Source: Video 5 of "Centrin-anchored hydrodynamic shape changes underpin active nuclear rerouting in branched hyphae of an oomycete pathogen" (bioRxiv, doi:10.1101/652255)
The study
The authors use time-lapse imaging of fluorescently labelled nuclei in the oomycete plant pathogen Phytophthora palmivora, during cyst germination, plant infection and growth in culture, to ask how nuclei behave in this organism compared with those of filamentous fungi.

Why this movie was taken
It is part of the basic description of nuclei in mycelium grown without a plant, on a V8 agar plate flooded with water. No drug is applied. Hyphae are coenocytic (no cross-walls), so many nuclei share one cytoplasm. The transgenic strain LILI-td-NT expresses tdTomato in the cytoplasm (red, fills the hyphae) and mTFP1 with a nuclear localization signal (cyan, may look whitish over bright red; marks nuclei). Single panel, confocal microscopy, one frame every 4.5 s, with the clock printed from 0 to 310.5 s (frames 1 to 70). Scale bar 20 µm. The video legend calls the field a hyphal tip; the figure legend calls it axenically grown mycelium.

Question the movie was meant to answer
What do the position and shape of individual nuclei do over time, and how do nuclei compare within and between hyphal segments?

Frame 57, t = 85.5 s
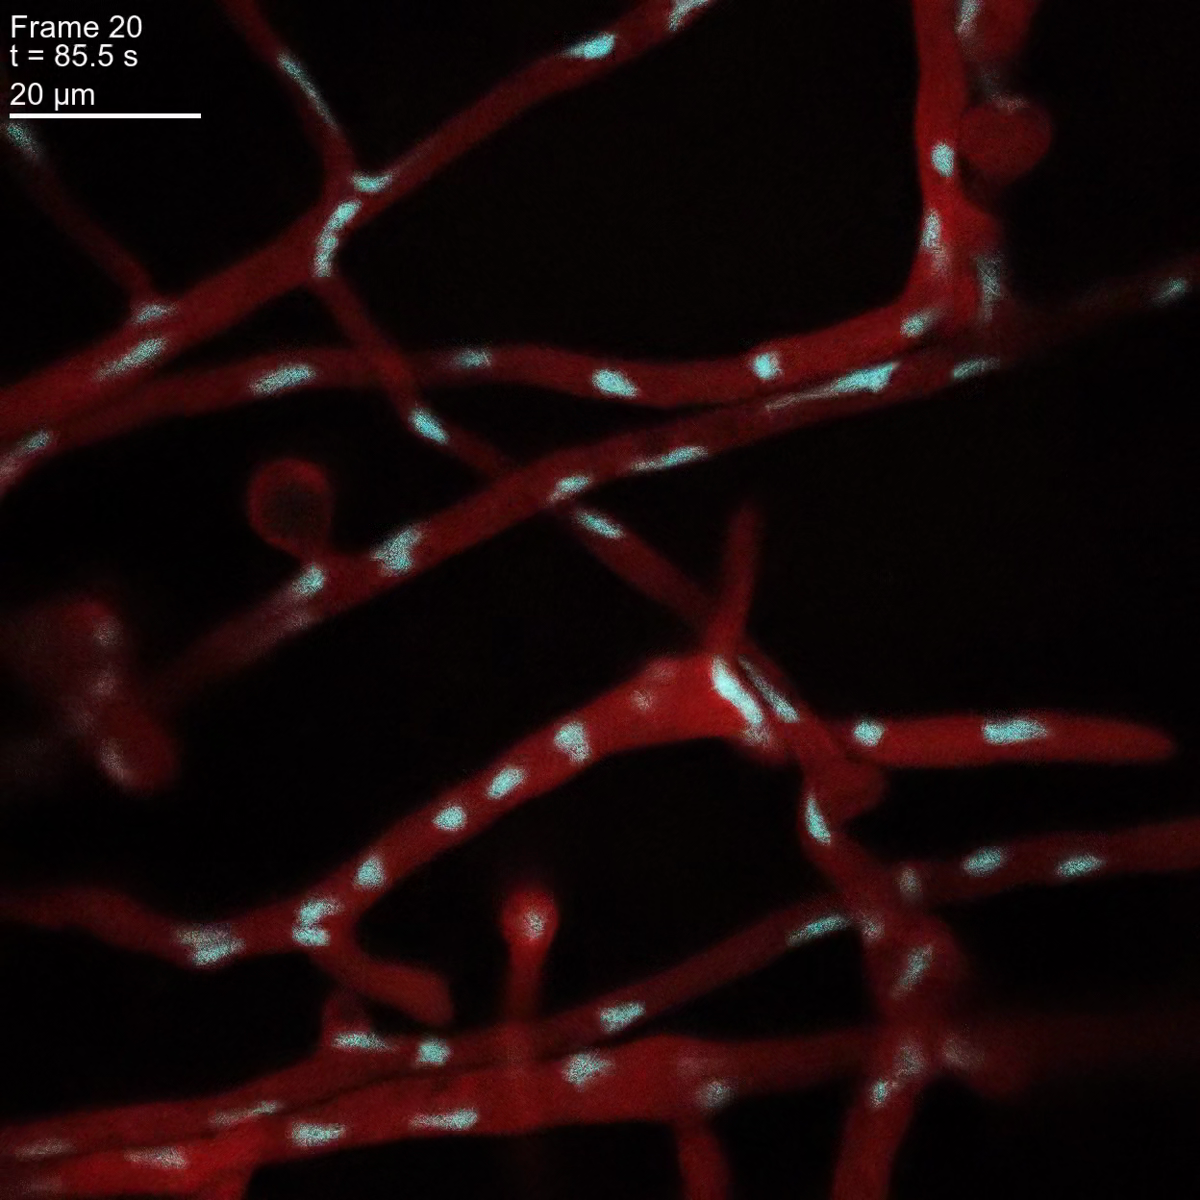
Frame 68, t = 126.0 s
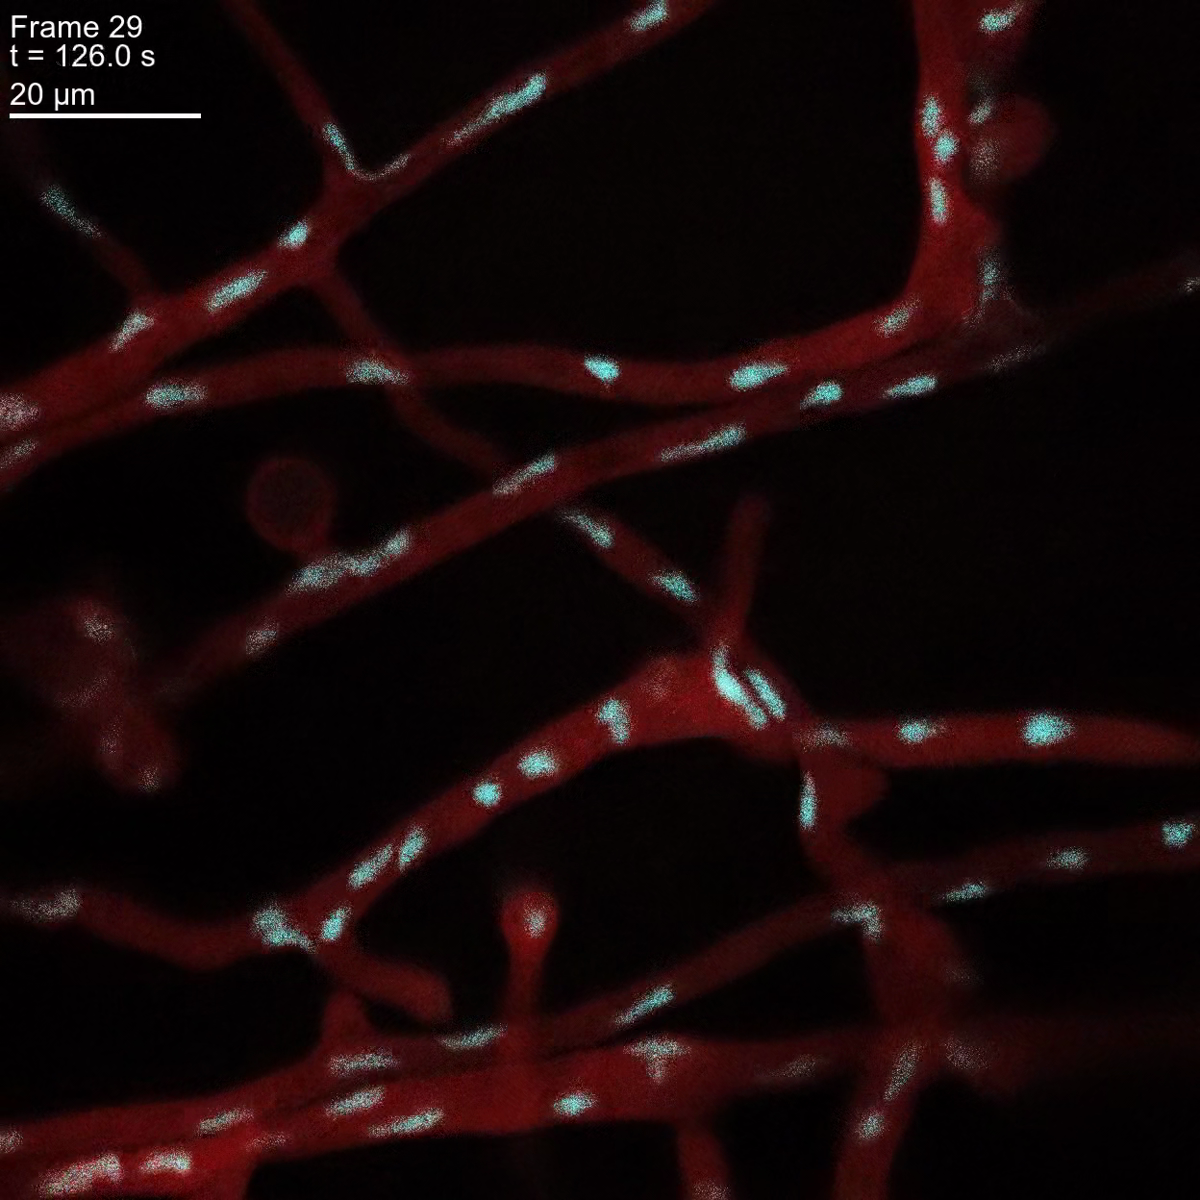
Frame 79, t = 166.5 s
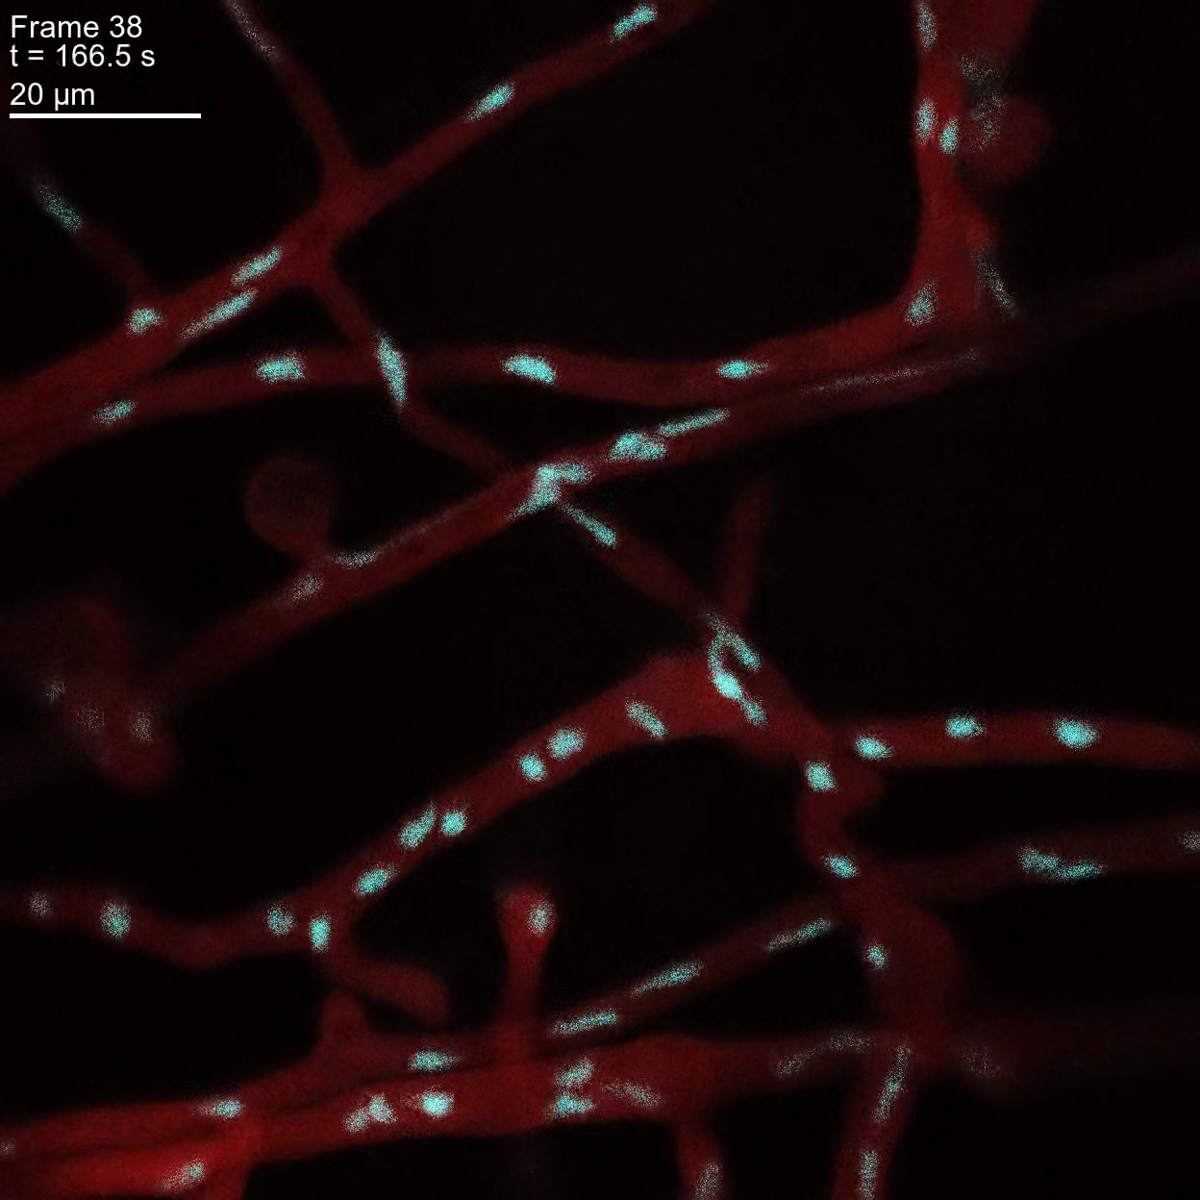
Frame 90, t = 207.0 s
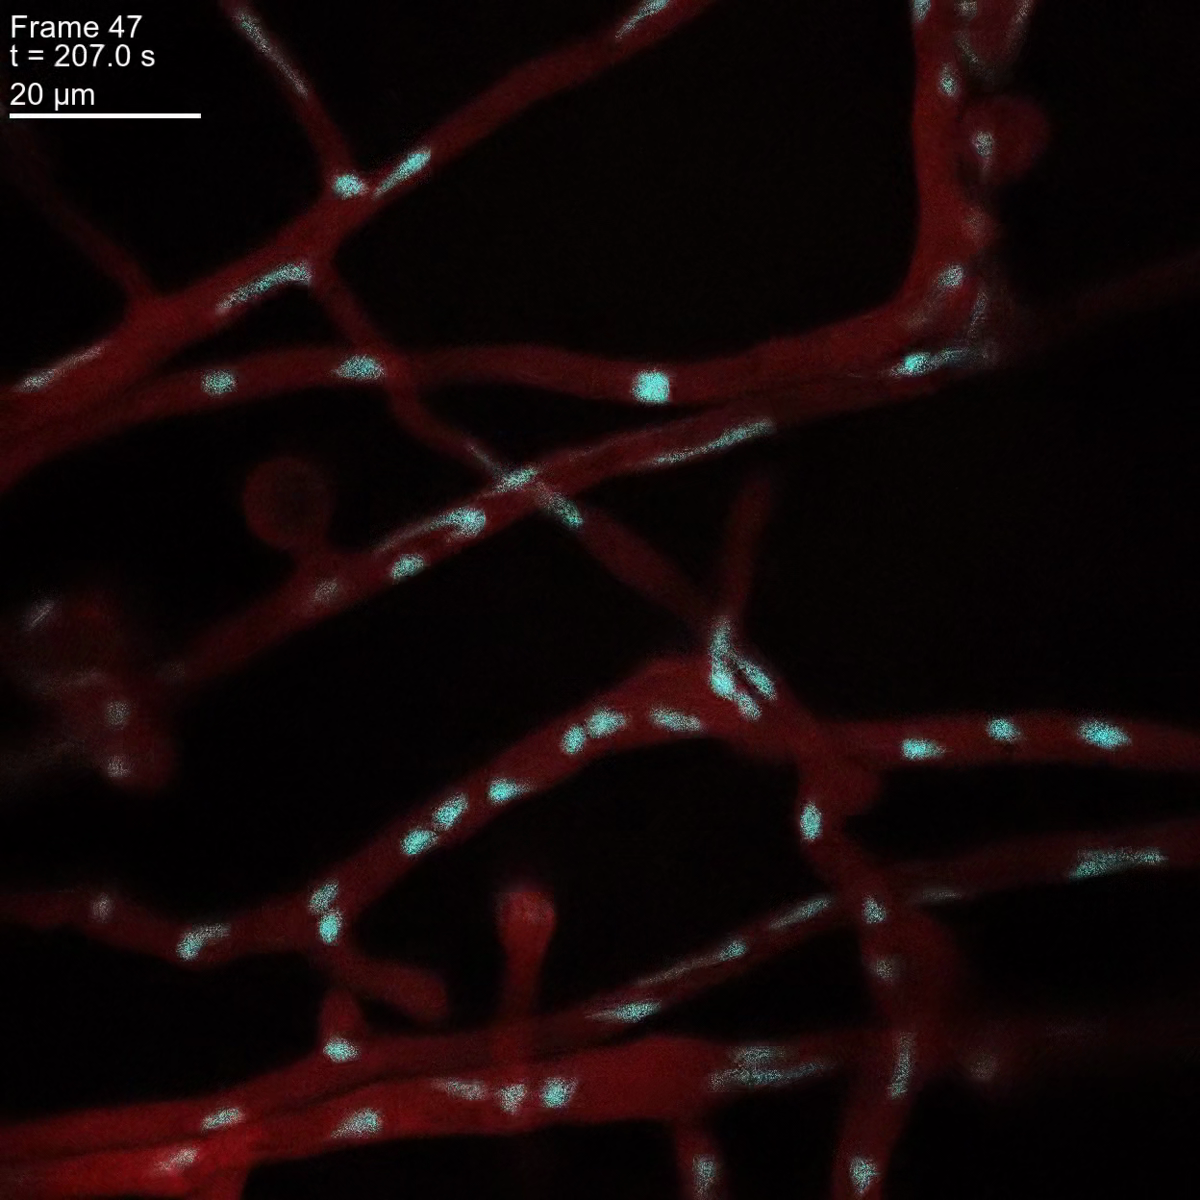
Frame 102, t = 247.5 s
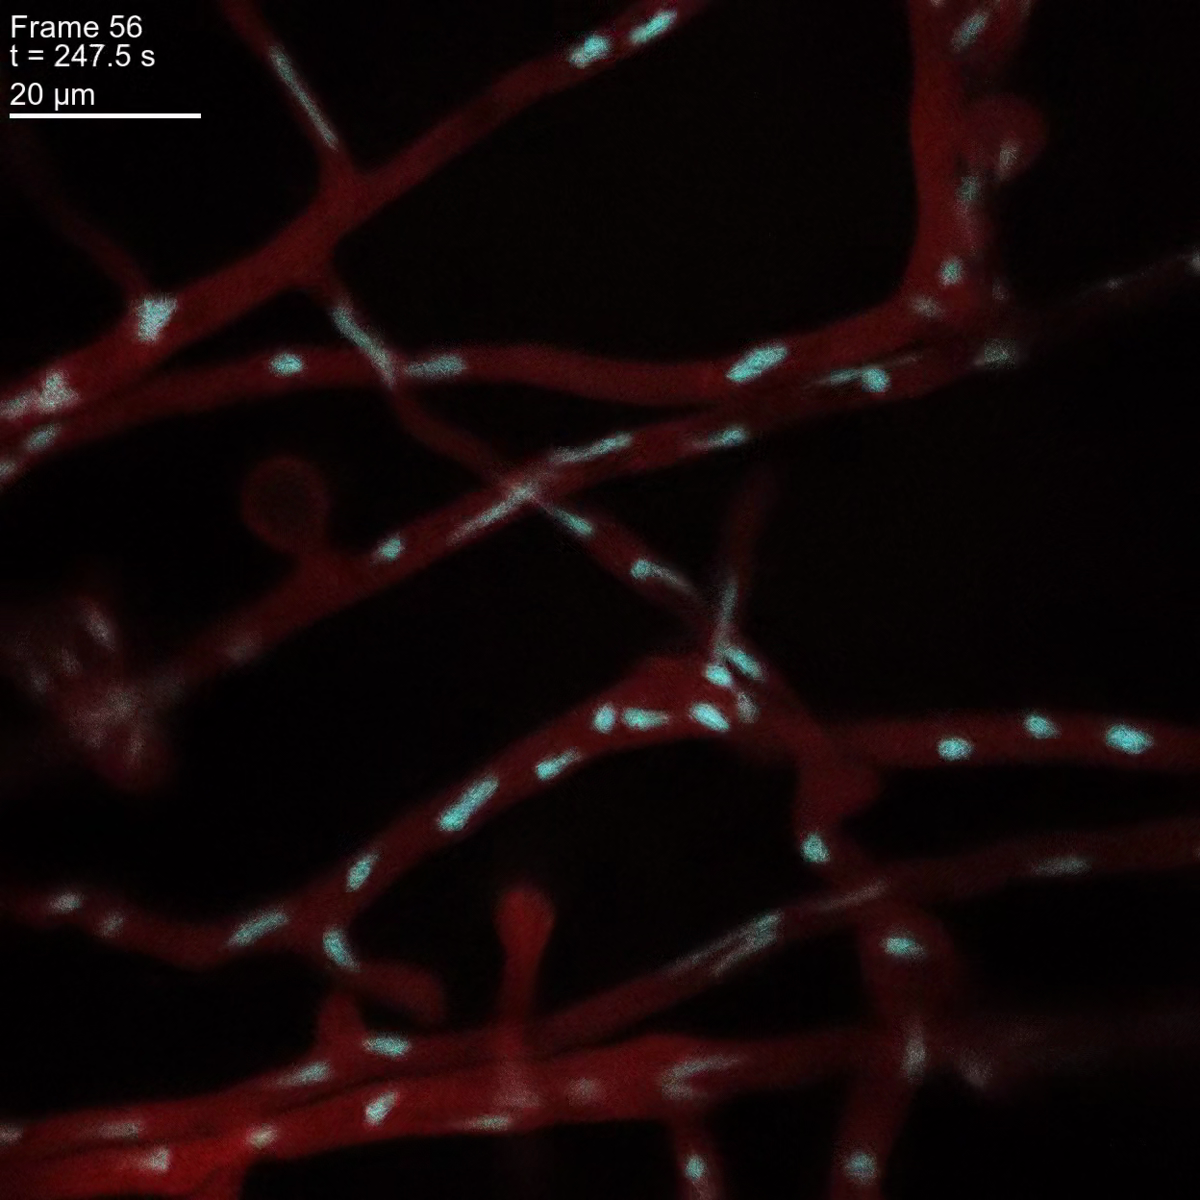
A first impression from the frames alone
Single nuclei reverse while others in the same hypha keep going forward. Seen: three backward excursions of roughly 5-11 µm (about 60-90, 148-190 and 195-234 s), during some of which another nucleus in the same hypha advances or holds. Inference: one-way bulk flow along a continuous tube cannot move two nuclei in opposite directions at once. Opposing motors, elastic recoil of a tethered nucleus, or counterflow near a junction could. All three happen in the stretch ending near the cluster, so a local cause is more likely than a reversal of the whole stream.

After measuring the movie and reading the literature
Some nuclei back up against a one-way stream
In one thin filament of a plant pathogen, three of five tracked nuclei in turn backed up about 6-10 µm while at least one neighbour moved forward, a behaviour the paper itself reports, partly with pictures of this same spot.

Nuclei in a Phytophthora hypha share one cytoplasm, so a nucleus that goes backward while its neighbours go forward is not simply drifting in a one-way stream. The first reader saw this three times in one thin hypha. It is there; its cause could not be tested in this movie, because there are no readable particles, z-stacks or drug.

I straightened the hypha and plotted nuclear signal against time, after removing repeated frames. Three of five tracked nuclei back up in succession: 10 µm from about 60 to 108 s, about 8 µm from 148 to 195 s, and about 6 µm from 200 to 234 s. In all three at least one neighbour advances. Fixed structures do not move. The third is the least clean, because a nucleus in the other hypha overlaps its tail, and around 207-225 s two nuclei cross unseen under the overlying hypha. Two further backslips of about 2 µm occur in the same stretch.

The inference that a reversal of the whole stream cannot explain this is sound. A local cause at the cluster is less certain. For it, four other legible hyphae here show forward motion or stalls with one slip of about 3 µm. Against it, Video 7 has a nucleus backing up elsewhere. Videos 3 and 6 show no clear case.

Spacing fits partly. At all three turns the gap behind was larger than the gap ahead. But one nucleus moved forward for 30 s with a more lopsided gap, and only one of three retreats ended near equal spacing. A gap is therefore not enough to cause a turn. A pointed tail leads the retreat clearly in the first nucleus, as expected from a pull at one end, but the pull itself is inferred.

The paper already reports this. It states that 8.5% of nuclei scored moved against the flow, and its Figure 4B appears to be the first excursion in this very field. Figure 4D shows the same hypha later, and Figure 8A models retreat into depleted segments. Its text gives active behaviour as 42% in control and 14% in benomyl, with centrin at the leading tip; I did not view Figures 6 and 7 or score Video 8. The journal version repeats the claim. What is left is a measured run of three reversals in one hypha. 

Side note: figure labels and movie clock differ (3.8 against 4.5 s steps), so absolute speeds are uncertain by about 18%. Real, and already reported.

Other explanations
1. Elastic recoil of a tethered, stretched nucleus, about 12% as sole cause. For: N2's tail stays near one spot before its front retreats. Against: N1 was compact at its turn, moved 10 µm as a whole, and formed its tail during the retreat.
2. Local counterflow at the junction or cluster, about 8%. For: all 3 excursions and both small backslips lie in one stretch, and four other legible hyphae in this movie show forward motion or stalls with one backslip of about 3 µm (a fifth trace, upper-left, was too poor to read). Against: neighbours a few µm away kept advancing; N3 turned about 13 µm before the junction; Video 7 has reversal elsewhere.
3. Overlapping separate tubes, about 4%. Against: nuclei follow one outline with no second wall seen. No z-stack, so not excluded.
4. Reversal of the whole stream, about 1%: contradicted by the opposite velocities.

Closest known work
Nearest opened: PMC6775453 (mBio 2019, journal version of the preprint; passages opened; its figures not viewed). Same: movement against the flow (Fig. 4B, 8.5%), citing video 5, and the depletion model (Fig. 8A). Left as new: only the measured run of three reversals with neighbour velocities and gaps, in one hypha.
Not opened: PMC13556228 (Podospora, microtubule-driven fast deformable nuclei; abstract opening seen in search), a related class in a different setting. PMC2794216 and PMC3740868 (Neurospora flow; cited by the source) could not be opened.

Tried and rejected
Whole-stream reversal (contradicted). Drift or repeated frames. Reading cytoplasmic flow from red texture (no usable signal). The cluster as a necessary cause (not supported: Video 7; but the clustering in this movie, a check, speaks for some local factor). A simple gap rule (not sufficient). Two Ashbya-directed searches returned nothing relevant.

